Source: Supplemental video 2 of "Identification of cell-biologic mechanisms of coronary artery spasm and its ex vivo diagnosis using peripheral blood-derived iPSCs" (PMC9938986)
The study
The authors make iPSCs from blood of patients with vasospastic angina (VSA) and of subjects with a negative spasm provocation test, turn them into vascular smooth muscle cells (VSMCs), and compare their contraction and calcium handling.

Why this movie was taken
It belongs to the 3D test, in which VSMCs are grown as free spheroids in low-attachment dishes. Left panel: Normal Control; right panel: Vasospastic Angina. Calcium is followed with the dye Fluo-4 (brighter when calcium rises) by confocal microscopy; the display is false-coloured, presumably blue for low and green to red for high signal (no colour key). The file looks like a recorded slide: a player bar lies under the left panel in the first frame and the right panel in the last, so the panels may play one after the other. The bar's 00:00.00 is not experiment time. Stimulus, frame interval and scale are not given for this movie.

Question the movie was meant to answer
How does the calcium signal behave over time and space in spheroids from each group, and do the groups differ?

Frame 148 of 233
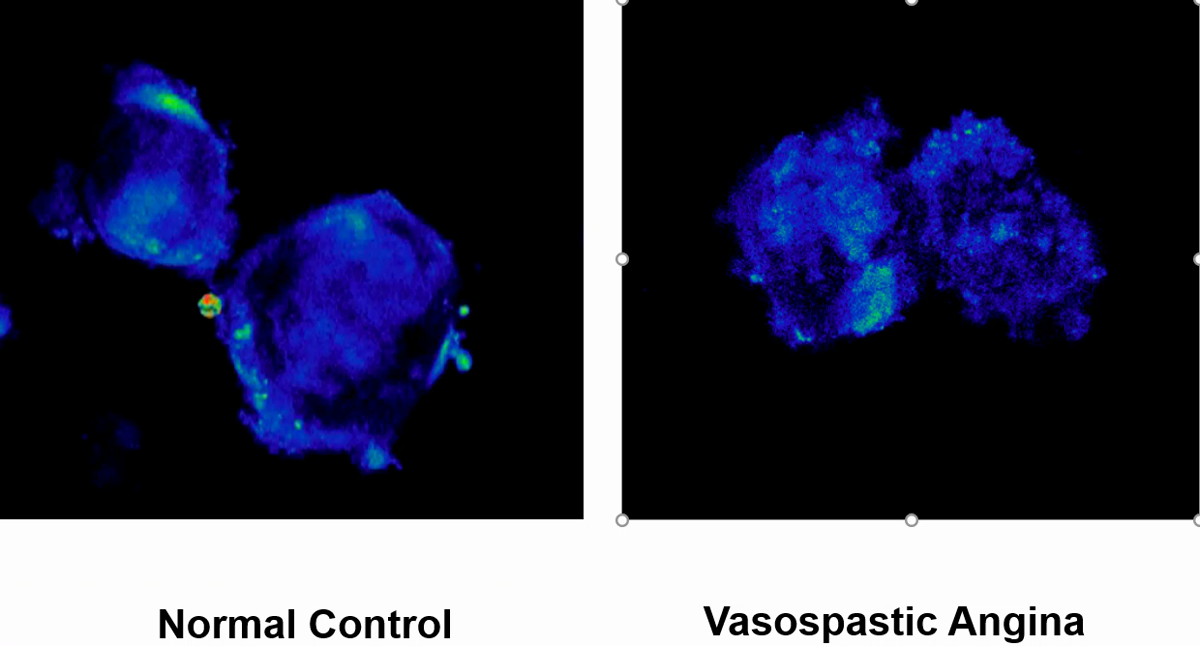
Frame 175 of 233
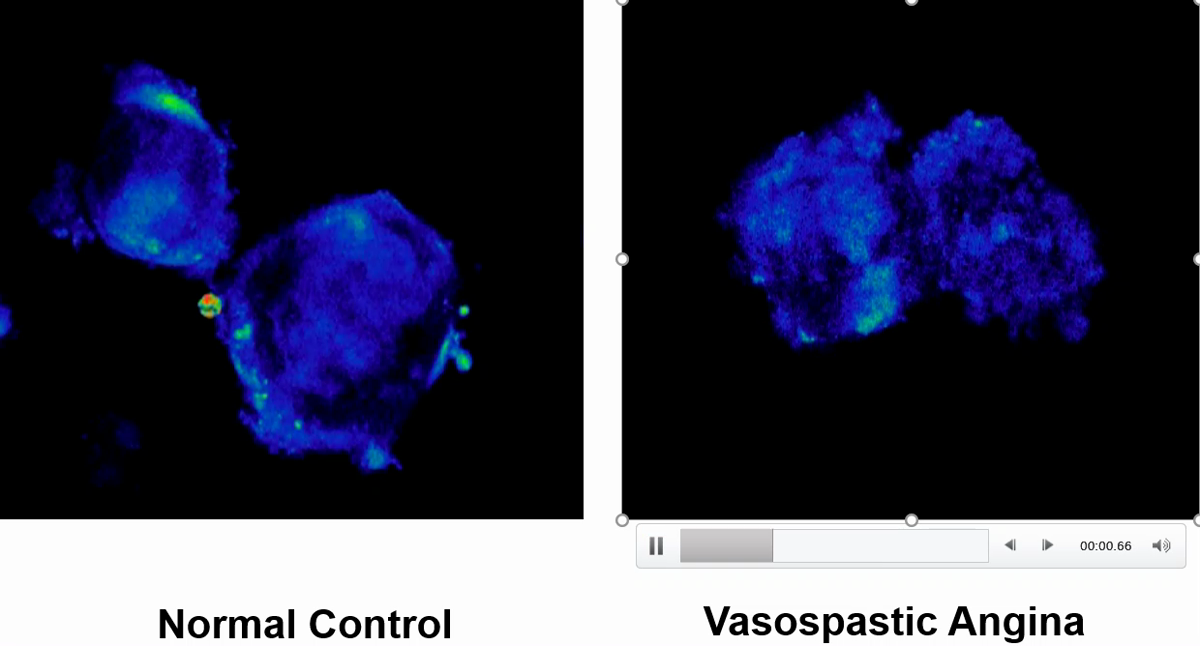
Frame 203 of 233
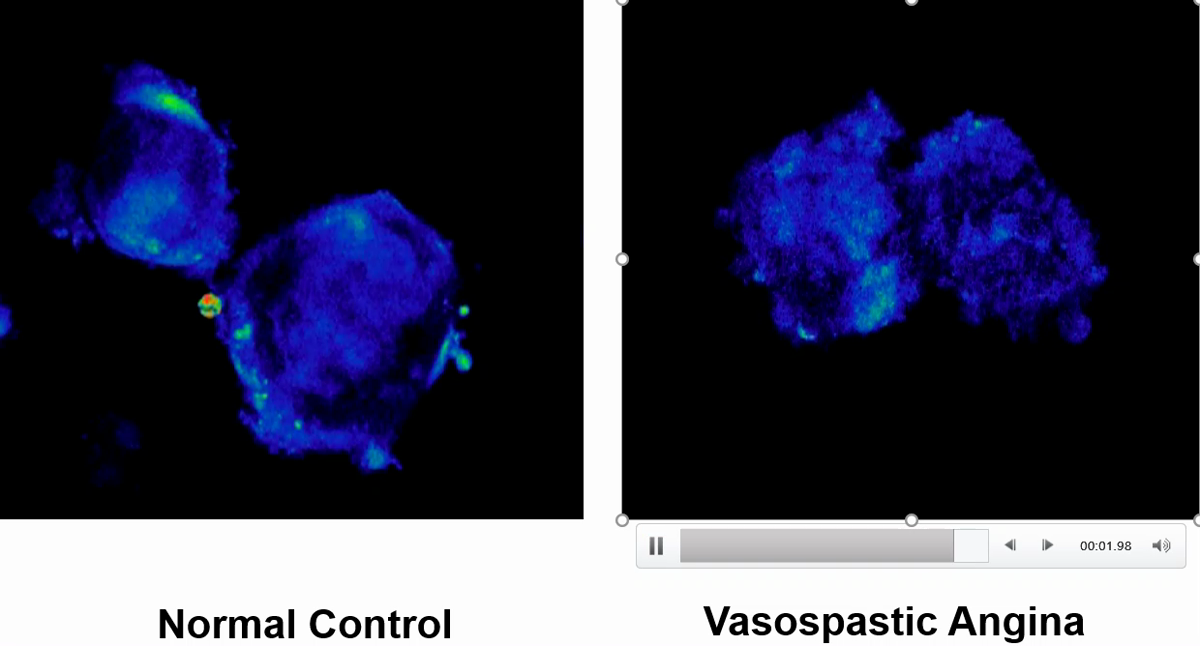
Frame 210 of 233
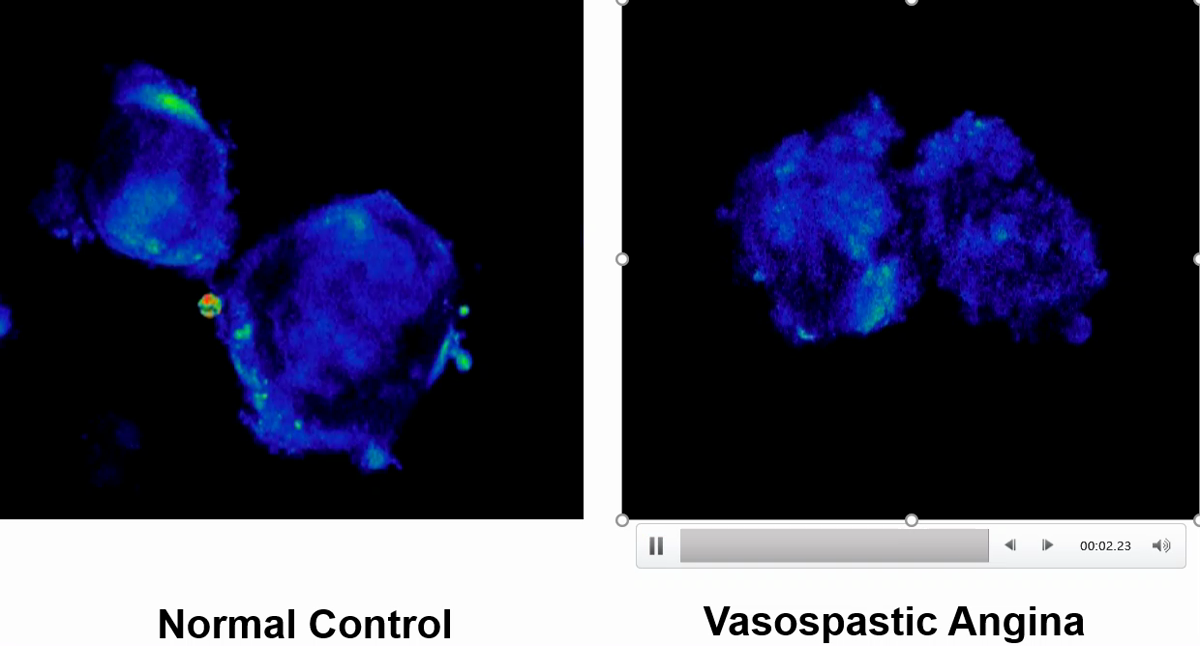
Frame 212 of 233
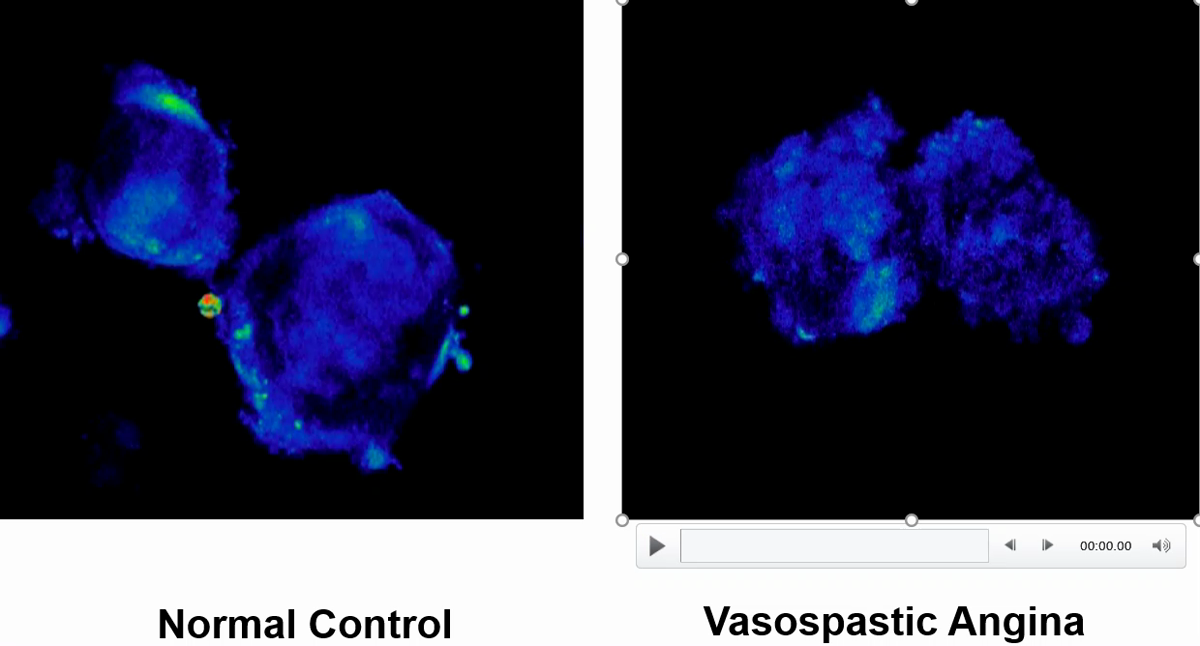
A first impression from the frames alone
Patient cells fire repeated calcium transients at the same fixed sites. Frames show the facing edge lighting at 167-172 and again at 180-184. An interior patch of the bright-group spheroid lights early, then again at 188 and 203. The spheroids move by less than 1% of their width, so focus change is a poor explanation. In smooth muscle, repeated firing at fixed sites usually means stores that release and refill. Inference: a minority of pacemaker-like or store-overloaded cells carries most of the activity, so the patient phenotype could be more hot spots and not a higher mean calcium. The controls show only one probable recurrent site.

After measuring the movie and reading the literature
Patient spheroids reflash calcium at the same patches
In one recording of muscle-cell clumps grown from a patient with coronary spasm, 17 of 18 later calcium flashes fell on patches that had already lit up in an early burst, which fits the repeated drug-evoked peaks the authors describe in single cells and ordinary smooth-muscle calcium oscillation.

Two tests that the wider claim needs could not be run. The large control spheroid moves and changes focus too much to score, and no blocker was used in spheroids. So nothing here shows that fixed hot spots are a patient trait, or what causes them. Figure S5, the paper's own figure of this experiment, could not be displayed.

What is seen is narrower. In one field of two touching patient spheroids, 5 of 6 active patches fire more than once. The clip has about 38 distinct images, drift is below a pixel, and quiet patches stay flat. A burst at frames 167-173 begins at 5 of 6 sites within two images. Of 18 later onsets, 17 fall mainly in the area of that burst, which is about a third of the spheroids; random placement puts 5-6 there, or 9 if only dimmer pixels are allowed. The exception is the apex flash at 186, the brightest of all.

Some measures are weaker. Area active at least twice is no better than chance at the lowest threshold. The west edge passes a strict trace test once only, and one outline pair in the patch near the contact overlaps by 0.30. The late small flashes cannot be seen in the green channel, and the west-edge ones at 192 and 195 in neither channel alone. They are unlikely to be plain noise: the inverted signal gives no onset after 186, against 11 real ones. The random model does not know cell outlines or depth.

The likeliest cause is ordinary. The supplement says carbachol was given to the spheroids, and single patient cells in the paper give two or three peaks after carbachol, fewer when the store pump SERCA2a is knocked down or mutated. I infer that the burst is the drug response and that responding cells then oscillate as stores release and refill. The moment of addition is unmarked, and the 2D protocol would put it later than the burst. 'Pacemaker-like' is not supported: intervals are irregular and activity runs down.

Controls do not settle it. The small control spheroid gives 4 onsets in a smaller area, about half the patient rate, and 2 of them share one rim site. The other movie shows one cell per group, so it cannot test sites.

The source already reports multiple sparks in patient spheroids. Repeated events in some smooth-muscle cells beside silent neighbours are known in bladder slices. What is left is a spatial detail in one patient field: a new case of a known kind.

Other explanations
Uneven visibility (about 25% as a contributor to the clustering): only well-loaded, in-focus cells can be seen firing. Against: clustering survives when random events are restricted to dim or to bright pixels; active sites sit at the 11th-50th percentile of brightness, a quiet patch at the 27th; the bright block does not fire. Not excluded: depth, cell outlines.
Pacemaker-like or store-overloaded minority as a patient hot-spot phenotype (about 10%): for, reuse of sites (17 of 18). Against or missing: irregular intervals, 5 of 6 sites start together, activity runs down, no blocker, one patient field.
Focus or drift (about 3%): drift <1 px, flat neighbours.
Replayed frames (about 1%): bar time advances, successive images differ.
Patient-control difference: cannot tell. Same detector, threshold 25: 26 onsets in 3846 grid cells of patient area (6.8 per 1000) against 4 in 1073 of the small control spheroid (3.7 per 1000; 1.9 if the two that coincide with shift or focus change are dropped). Two of the 4 control onsets (26, 140) share one rim site, already bright at frames 1-20, so recurrence is not absent in control. Inserted flashes were recovered 88-92% of the time there. The large control spheroid could not be scored.

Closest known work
Nearest: PMC9938986 (source; text passages and Figs 2-6 opened): repeated peaks per patient cell after carbachol and multiple sparks in patient spheroids. Same cells and drug. Left as new: that in this one spheroid field later flashes reuse the burst patches (17 of 18) and about two thirds of the imaged area stays silent. 
PMC13506759 (opened in part): repeated calcium events per smooth-muscle cell in bladder slices, some cells with little or no activity, carbachol series; same heterogeneity, other tissue. 
PMC3567057 (opened in part): describes asynchronous repetitive waves in individual arterial smooth-muscle cells (Iino 1994). 
PMC10279852 (opened in part): faster agonist-evoked oscillations in a hyperresponsive mouse strain, airway. 
PMC2697709: not openable. Searches 18-20, 23-25, 31-32 returned no title or opening describing recurrent-site maps in patient smooth-muscle spheroids.

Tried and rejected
Drift/focus in the patient panel: rejected. Replayed frames: bar time advances at the frames read. Pacemaker rhythm: intervals irregular. Clustering as a brightness effect: survives dim-only and bright-only random placement. 'Active at least twice' as the test: threshold-dependent, replaced by late-onset-in-burst-area. Large control spheroid by registration: dominated by motion edges; first mask for the small one missed it, redone. Figure S5: not available.

